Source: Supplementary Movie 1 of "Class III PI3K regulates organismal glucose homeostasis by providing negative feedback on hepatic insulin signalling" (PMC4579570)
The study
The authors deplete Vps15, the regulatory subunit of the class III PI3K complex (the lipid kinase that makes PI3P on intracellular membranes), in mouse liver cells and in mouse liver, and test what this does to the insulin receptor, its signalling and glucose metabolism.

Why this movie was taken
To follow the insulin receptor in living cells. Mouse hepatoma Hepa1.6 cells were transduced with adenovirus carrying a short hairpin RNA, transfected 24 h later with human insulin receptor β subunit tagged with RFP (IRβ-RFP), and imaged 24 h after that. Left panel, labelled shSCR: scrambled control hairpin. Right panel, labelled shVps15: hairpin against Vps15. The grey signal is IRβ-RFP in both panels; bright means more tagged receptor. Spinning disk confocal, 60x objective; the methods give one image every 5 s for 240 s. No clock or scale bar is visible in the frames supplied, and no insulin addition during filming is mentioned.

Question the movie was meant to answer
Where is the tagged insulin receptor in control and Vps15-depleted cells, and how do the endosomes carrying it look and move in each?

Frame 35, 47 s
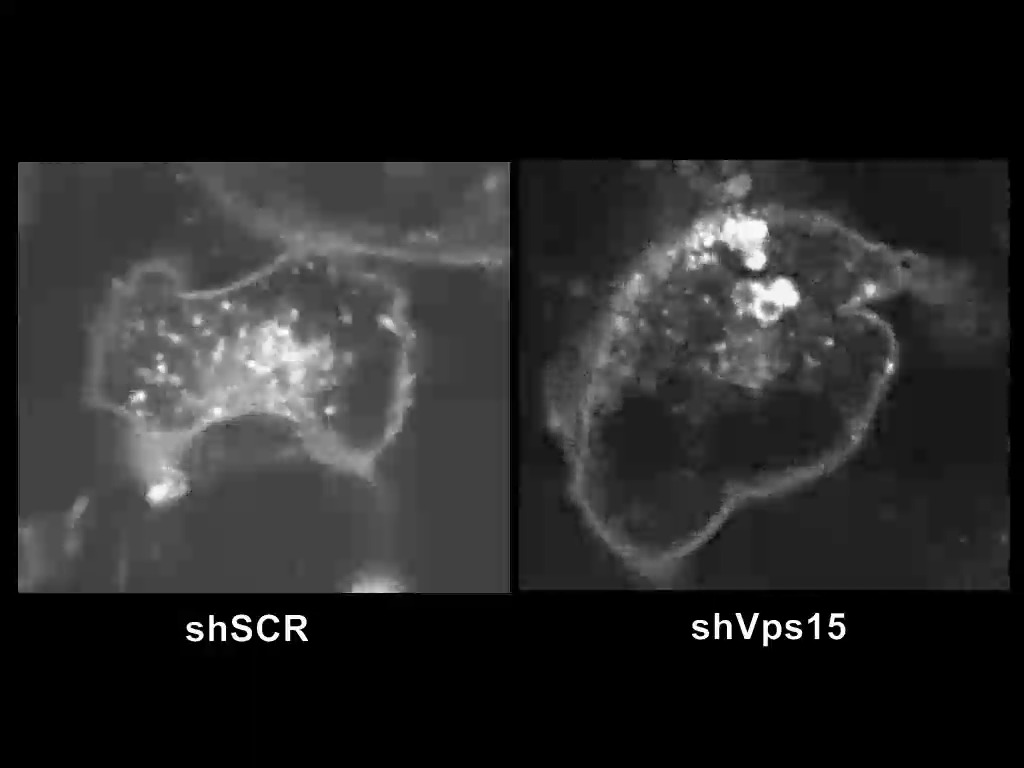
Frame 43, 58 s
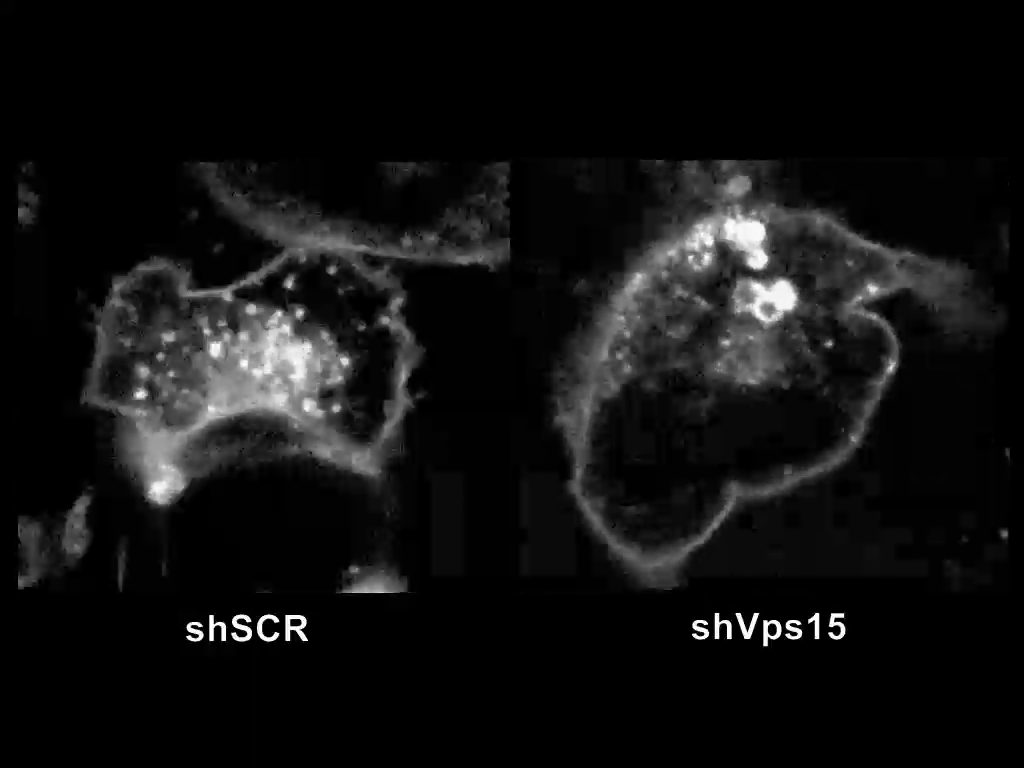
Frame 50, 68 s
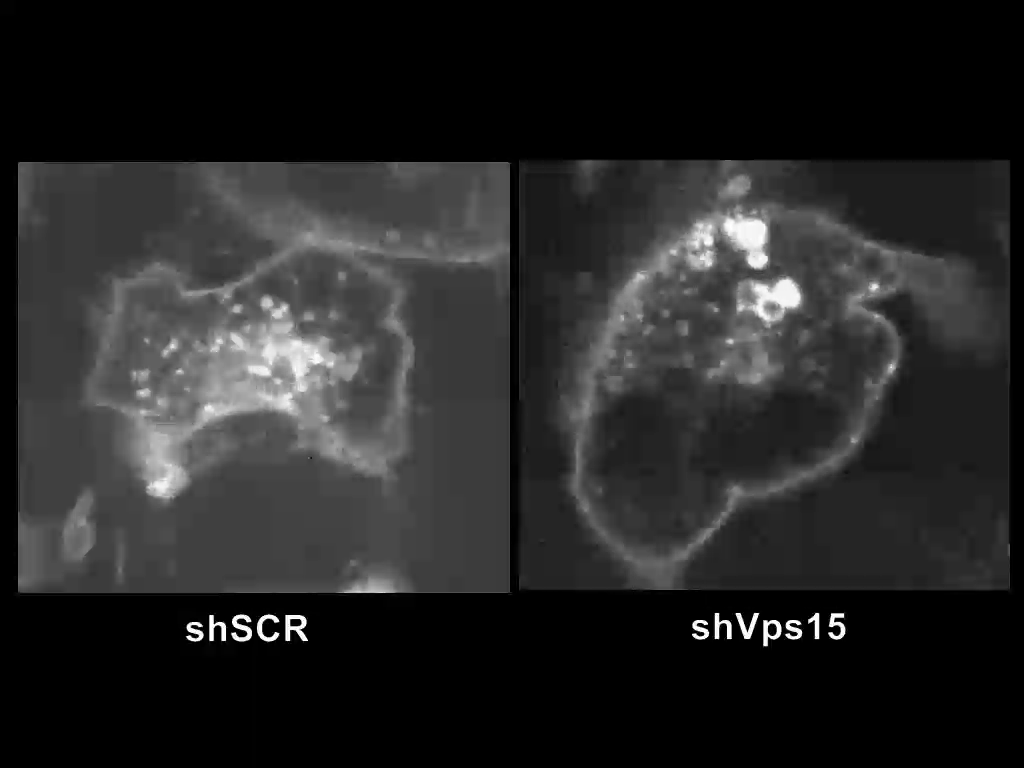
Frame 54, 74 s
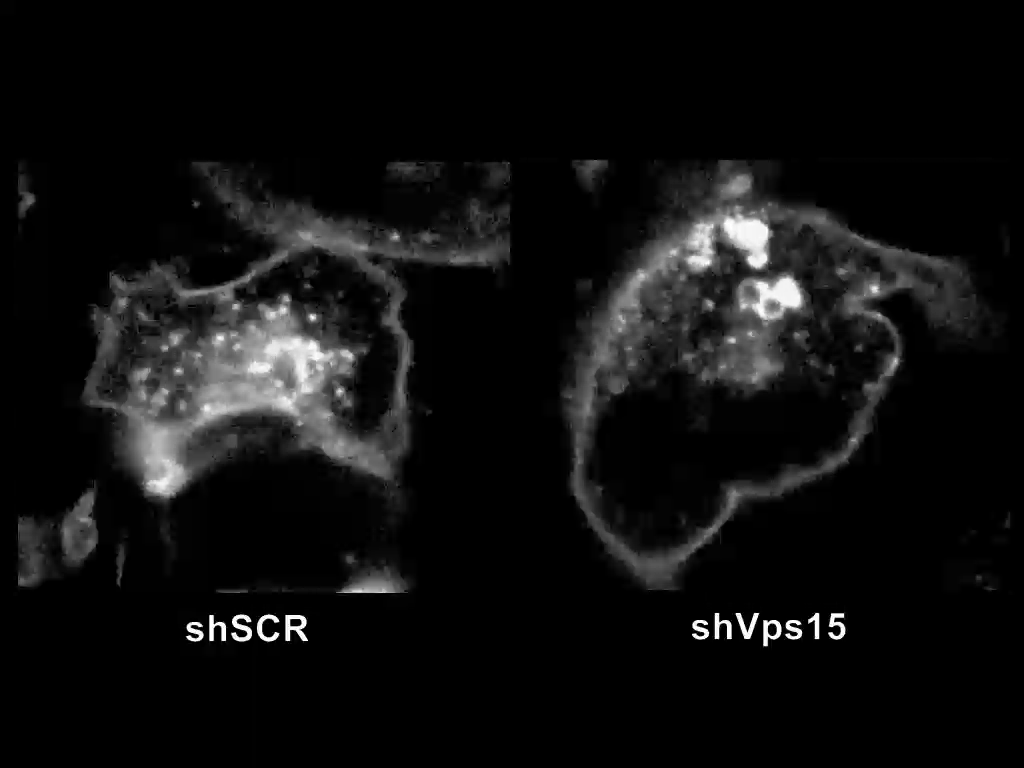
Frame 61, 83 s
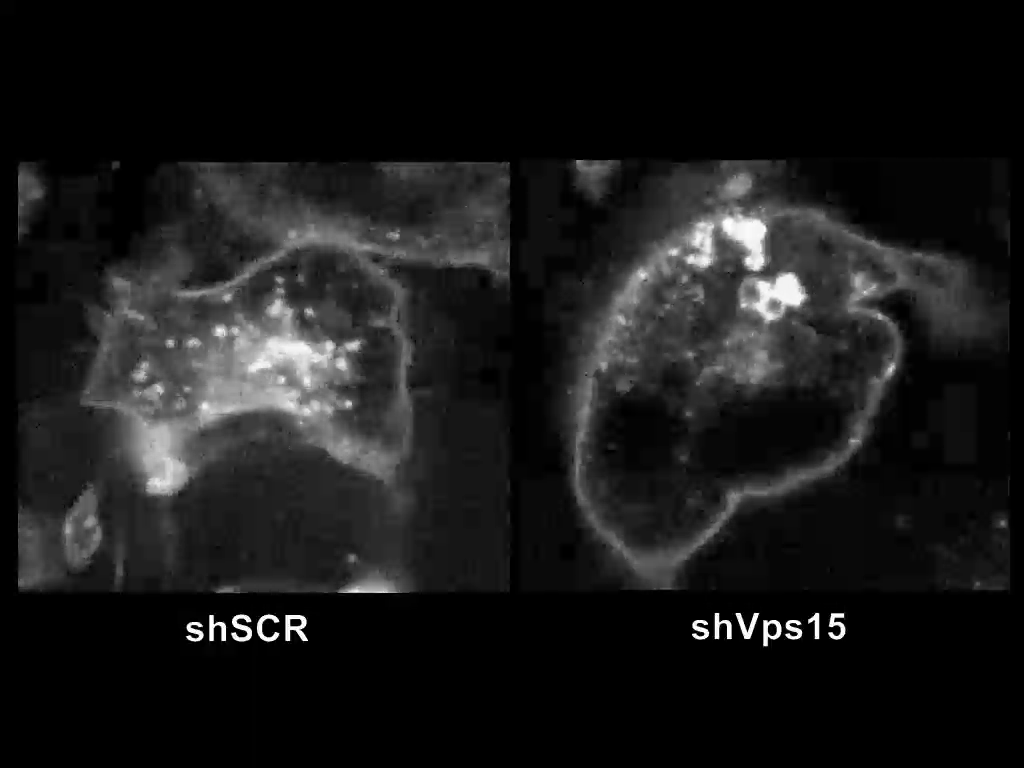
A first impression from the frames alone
Cleft receptor goes from a paused spot to a rounded rim, then to a lasting bright cap. Seen: a punctum sits at the cleft from 47 to 74 s, becomes a cup by about 82 s, and a rim nearly as wide as the anchored compartments at 94-104 s. It then becomes a cap or crescent that stays near the cleft to the end while small puncta rearrange around it. Inference: this may be an enlarged compartment forming beside the plasma membrane, such as a macropinosome or swelling early endosome that does not travel inward as it matures. Known from other work: PI3P normally appears on new macropinosomes and early endosomes and supports their maturation. A membrane fold seen end-on fits equally well.

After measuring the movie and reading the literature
Receptor spot, brief ring, lasting patch at notch
In one liver-derived cell depleted of Vps15, insulin receptor in a notch of the cell edge appears as a bright spot, then briefly as a faint ring, then as a bright patch that stays there, but one event in one cell cannot say whether this is a folded surface membrane or a small compartment under it.

What decides between fold and compartment cannot be tested here: there is no fluid dye, surface label, PI3P probe or z-stack, and this is 1 event in 1 depleted cell beside 1 control cell. A brightness test I could run came out against my first reading.

Seen. Two receptor spots on the appendage's lower membrane at 37-42 s are followed by one bright spot at 47-74 s. In a single 5 s interval the peak jumps 10 px and a V-shaped pattern appears. At 100-110 s there is a ring about as wide as the cell's anchored compartments, strong at lower left and barely closed at upper right. It flattens into a crescent, which becomes a Y-shaped junction in the last minute. Focus elsewhere does not change. Swelling of the spot into the ring was not seen; one pattern replaced another between images. An automatic ring score does not single this ring out.

Meaning. The patch is bright, 2.4-3.8 times the plasma membrane to the end. But a static dot on the same cell's edge reaches 3.1, and the control cell's foot reaches 2.9 times its own membrane, so brightness alone cannot place the receptor inside. The patch lies on the membrane contour, adjoins a second void with a shared wall, and ends as a junction of membrane lines. The control cell's edge throws out a lamella that folds into an arc and collapses, so crescents form without Vps15 loss. Against a fold, that arc reached only 1.06 times its membrane, the patch's median brightness is closer to that of puncta, and its individual steps do not follow the neighbouring membrane. I put surface folding with docked puncta at 45%, a cortical compartment at 38%, and regrouped puncta or focus at the rest.

No effect of Vps15 can be claimed. If it was a macropinosome, collapse at the surface is ordinary: in the nearest paper I opened only about 40% in normal cells gain endosomal identity, and the first Phafin2 step does not need VPS34. Ruffles that fail to seal also collapse back.

The source paper reports receptor on enlarged, static endosomes after Vps15 depletion. Figs 1 and 2 and Supplementary Figs 1, 2 and 6 do not show this event; Fig. 2a is the same cell before it. My searches found no insulin receptor case, so what is new is only cargo and cell in one unproven event.

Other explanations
1. Cortical compartment: enlarged endosome or macropinosome-like vesicle that flattens without moving inward, about 38%. For: ring as wide as the anchored compartments and seen in 3-4 images; endosome-like median brightness; paper reports receptor on enlarged static endosomes. Against: no dye or marker; shallow closure; continuity from spot to ring not shown; bright surface structures overlap in brightness.

2. Regrouped puncta, with compression making a ring, about 14%. For: two spots precede one; blocky coding; 5 s interval; detector fires widely. Against: ring in a similar place in several independent images.

3. Focus shift, about 3%. Against: no sharpness step elsewhere.

4. Failure caused by lost class III PI3P: a subset of rival 1, untested. Against: on new macropinosomes the first Phafin2 step is VPS34-independent, and only about 40% gain endosomal identity even in normal cells.

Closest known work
Nearest opened: PMC8590015, Phafin2 and macropinosomes. Same: irregular new macropinosomes near the membrane, many collapsing back before gaining 2xFYVE; about 40% succeed in normal cells, 20% without Phafin2; first Phafin2 step VPS34-independent. Differs: proven macropinosomes, no insulin receptor, no Vps15 depletion. Left as new: only the cargo and cell, in 1 event of unproven identity.
PMC4579570 (source, opened at relevant passages): enlarged static receptor endosomes in the same cells; no cleft sequence.
PMC8355319 (opened): macrophage ruffle collisions form macropinosomes at the ruffle base; with PI3K inhibited, spherical forms collapse into the surface. Differs: macrophages.
PMC8946653 (opened): VPS34-IN1 gives enlarged, vacuolised, mainly perinuclear Rab5 endosomes. Differs: transferrin, not an edge cleft.
PMC6155086 (opened): VPS34 inhibition or knockdown lowers dextran uptake in Tsc2-deficient cells only. Differs: bulk uptake.
PMC4179697, PMC8325962 (search openings only).
Searches pairing insulin receptor with macropinocytosis returned no insulin receptor case.

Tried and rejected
Brightness as proof of an internal compartment: I used this at first; a direct comparison then found the static edge dot up to 3.09 and the control foot up to 2.87 times PM, so it was dropped (the dot and foot could themselves hold docked vesicles, untested). Automatic ring counting: 16-60 hits per image, dominated by compression noise and dark voids (first attempt gave no output). Signal conservation from spot to ring: 530-970 at 47-74 s versus 940-1125 at 100-115 s in PM units, but varies with image offset. Cap-membrane coupling: slow shared drift only. Focus change: no evidence. Absolute size: bar length not stated.

